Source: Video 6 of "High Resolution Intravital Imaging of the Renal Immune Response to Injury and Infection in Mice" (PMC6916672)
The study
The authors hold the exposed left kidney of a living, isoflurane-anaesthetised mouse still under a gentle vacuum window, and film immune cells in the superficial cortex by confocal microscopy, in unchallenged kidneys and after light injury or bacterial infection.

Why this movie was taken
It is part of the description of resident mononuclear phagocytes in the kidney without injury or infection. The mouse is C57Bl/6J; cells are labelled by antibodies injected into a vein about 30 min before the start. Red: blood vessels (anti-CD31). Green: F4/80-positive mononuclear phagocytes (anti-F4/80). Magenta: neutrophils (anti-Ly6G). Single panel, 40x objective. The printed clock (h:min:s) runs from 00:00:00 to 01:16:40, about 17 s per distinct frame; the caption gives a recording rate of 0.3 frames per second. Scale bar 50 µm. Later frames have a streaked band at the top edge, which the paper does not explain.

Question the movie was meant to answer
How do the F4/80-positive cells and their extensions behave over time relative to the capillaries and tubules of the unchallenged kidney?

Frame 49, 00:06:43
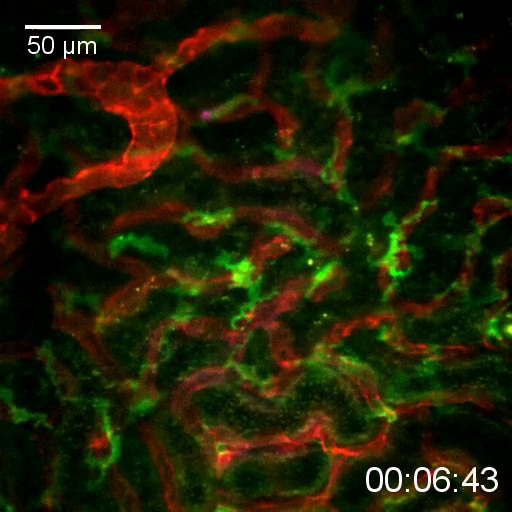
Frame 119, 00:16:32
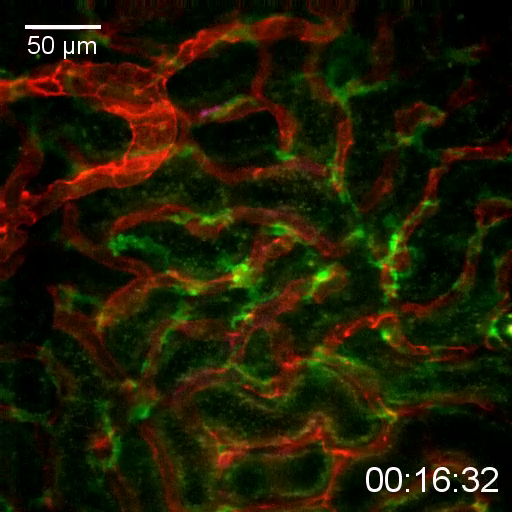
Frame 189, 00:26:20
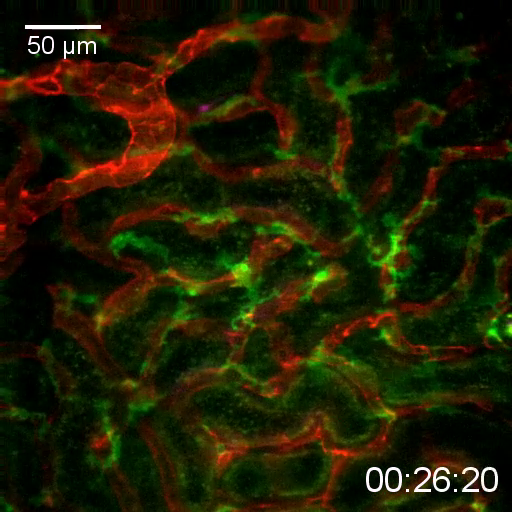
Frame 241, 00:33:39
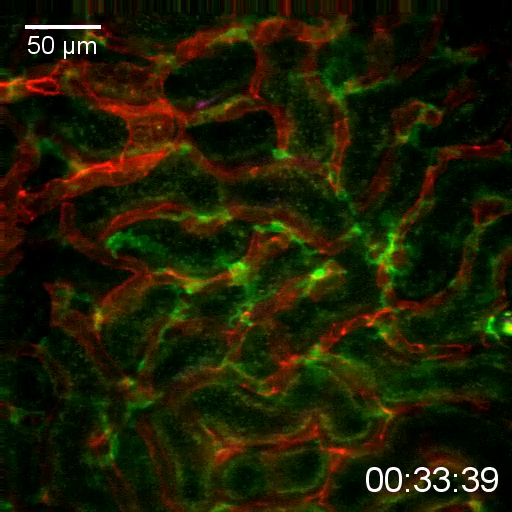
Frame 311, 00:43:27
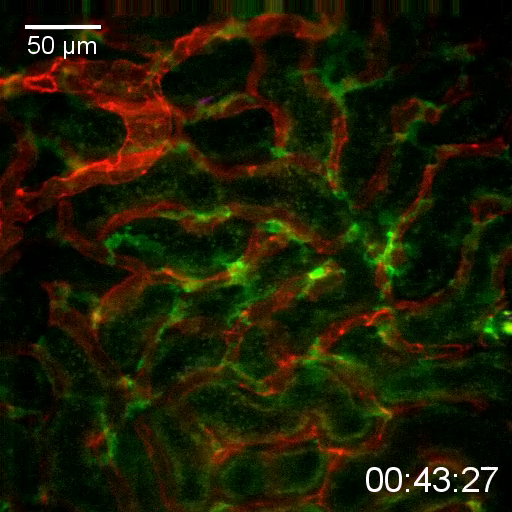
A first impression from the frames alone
A second phagocyte may lengthen along its capillary and stay lengthened. Seen: at the start this cell is a compact, partly fenestrated patch on the capillary. From about 00:08 to 00:13 its end nearest the wide vessel's left branch reaches further back along the CD31-positive wall. By eye on the contact sheets the gain is roughly 10-15 µm after allowing for field drift. The longer profile persists and still seems longer in the last frame, when the wide vessel's mosaic has returned to a depth like the start. The notes treat the arched cell as the only strong case of process growth. Inference: this may be a lasting extension along a vessel, unlike the arched cell's reversible tip. A sloping process entering the section would look similar, and the later F4/80 brightening also flatters its length.

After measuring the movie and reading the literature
Kidney immune cell stretches along a capillary
In one living, uninjured mouse kidney, one resident immune cell pushed an arm about 15 micrometres along a capillary within about seven minutes and still appeared about 9 micrometres longer at the end; the source paper already circles this very arm as an example of extension.

What cannot be tested comes first. This movie has no z-stack and no second marker, so a process sloping into the focal plane can only be judged from the CD31 pattern. The count is one process of one cell in one mouse.

Within that limit, the extension is there. The cell starts as a compact patch whose left edge is steady to about 1 px for 40 frames. From about 00:06 to 00:13:36 the edge advances smoothly at 1.7 µm/min, gaining 15 µm. Meanwhile the capillary pattern hardly changes: landmarks stay within 0.2 px, and the red image before and after correlates at 0.986, against 0.991-0.994 in quiet intervals. A second advance at 00:32-00:34 again reaches 15 µm, with red correlation 0.992. Two of two large advances therefore pass the focus check.

Other measurements go the other way. Between the advances the tip withdraws to about 8 µm, and that interval has the largest red change of the six compared (0.970), so focus may share in it. Near frame 418 the tip jumps in one step as red similarity jumps, which is most likely a focus shift. After frame 230 the tip position and red similarity co-vary (raw r -0.65). The last frames still show a gain of about 9 µm, but their red pattern matches the start only to 0.91. Partial persistence is likely, not proved.

The first reader's contrast with the 'reversible' arched cell is therefore too strong: this tip also gives back about half its gain. The brightening at 00:44 is not the cause, since the normalised profile is no longer after it.

Other movies cannot help: Video 4 lasts 84 seconds, and Videos 8 and 10 are coarse stacks of injured or infected kidney.

The authors already show the event. Figure 5 circles this stretch of capillary, empty in panel A and filled by the process in panel B, and calls it extension and retraction of dendrites. Figures 3 and 4 are still images of other fields. Motile protrusions of vessel-associated macrophages are also described in skin and liver; the most relevant kidney paper could not be opened.

What is left as new is a time course from one process. Its cause, its function and its side of the vessel wall remain untested. Z-stacks in a CX3CR1 reporter, counted over many cells, would settle whether such extensions last.

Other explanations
1. Sloping process entering a shifting focal plane. First advance about 8%, second about 15%, withdrawal about 35%, the jump near frame 418 about 80%. For: no z-stack; red similarity changes at the withdrawal (0.970) and at frame 418; co-variation after frame 230. Against, for the advances: red change close to that of quiet intervals (0.986 and 0.992 against 0.991-0.994) and gradual tip movement over many frames.
2. F4/80 brightening at 00:44 (under 2%). Against: both advances finish before it and the normalised tip is not longer after it.
3. Lateral drift or stretch (under 2%). Against: CD31 landmarks within 0.7 px to the end.
4. A second F4/80+ cell arriving beneath (under 3%). For: no membrane or nuclear marker. Against: continuous advance from the existing edge, no separate body seen.

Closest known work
PMC6916672 (source, opened): nearest; the same process of the same cell, circled in Figure 5. It lacks only the numbers and the out, back, out again course.
PMC4961461 (opened in passages): mostly sessile perivascular skin macrophages with protrusions through, and some aligned with, endothelial junctions; different organ, and luminal entry is not claimed here.
PMC9525399 (opened in passages): liver Kupffer cells, static body with motile protrusions; luminal cells.
PMC12064663 (opened in passages): only its reference list matched.
PMC4983224 (kidney-resident macrophages and trans-endothelial transport): not in the open collection, so unchecked.
PMC6141464: abstract only; no process dynamics in it.

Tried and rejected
A phase-correlation call with an unsupported option failed and was rerun. A first tip finder stopped at the dim neck of the process at thresholds 0.3-0.4 and was replaced by an outermost-edge finder. My earlier statement that the tip reverses with little red change was wrong: the withdrawal has the largest red change of the six comparisons. A leftover folder could not be opened as a movie. Searches for older two-photon work on kidney dendritic cells found no matching open paper.

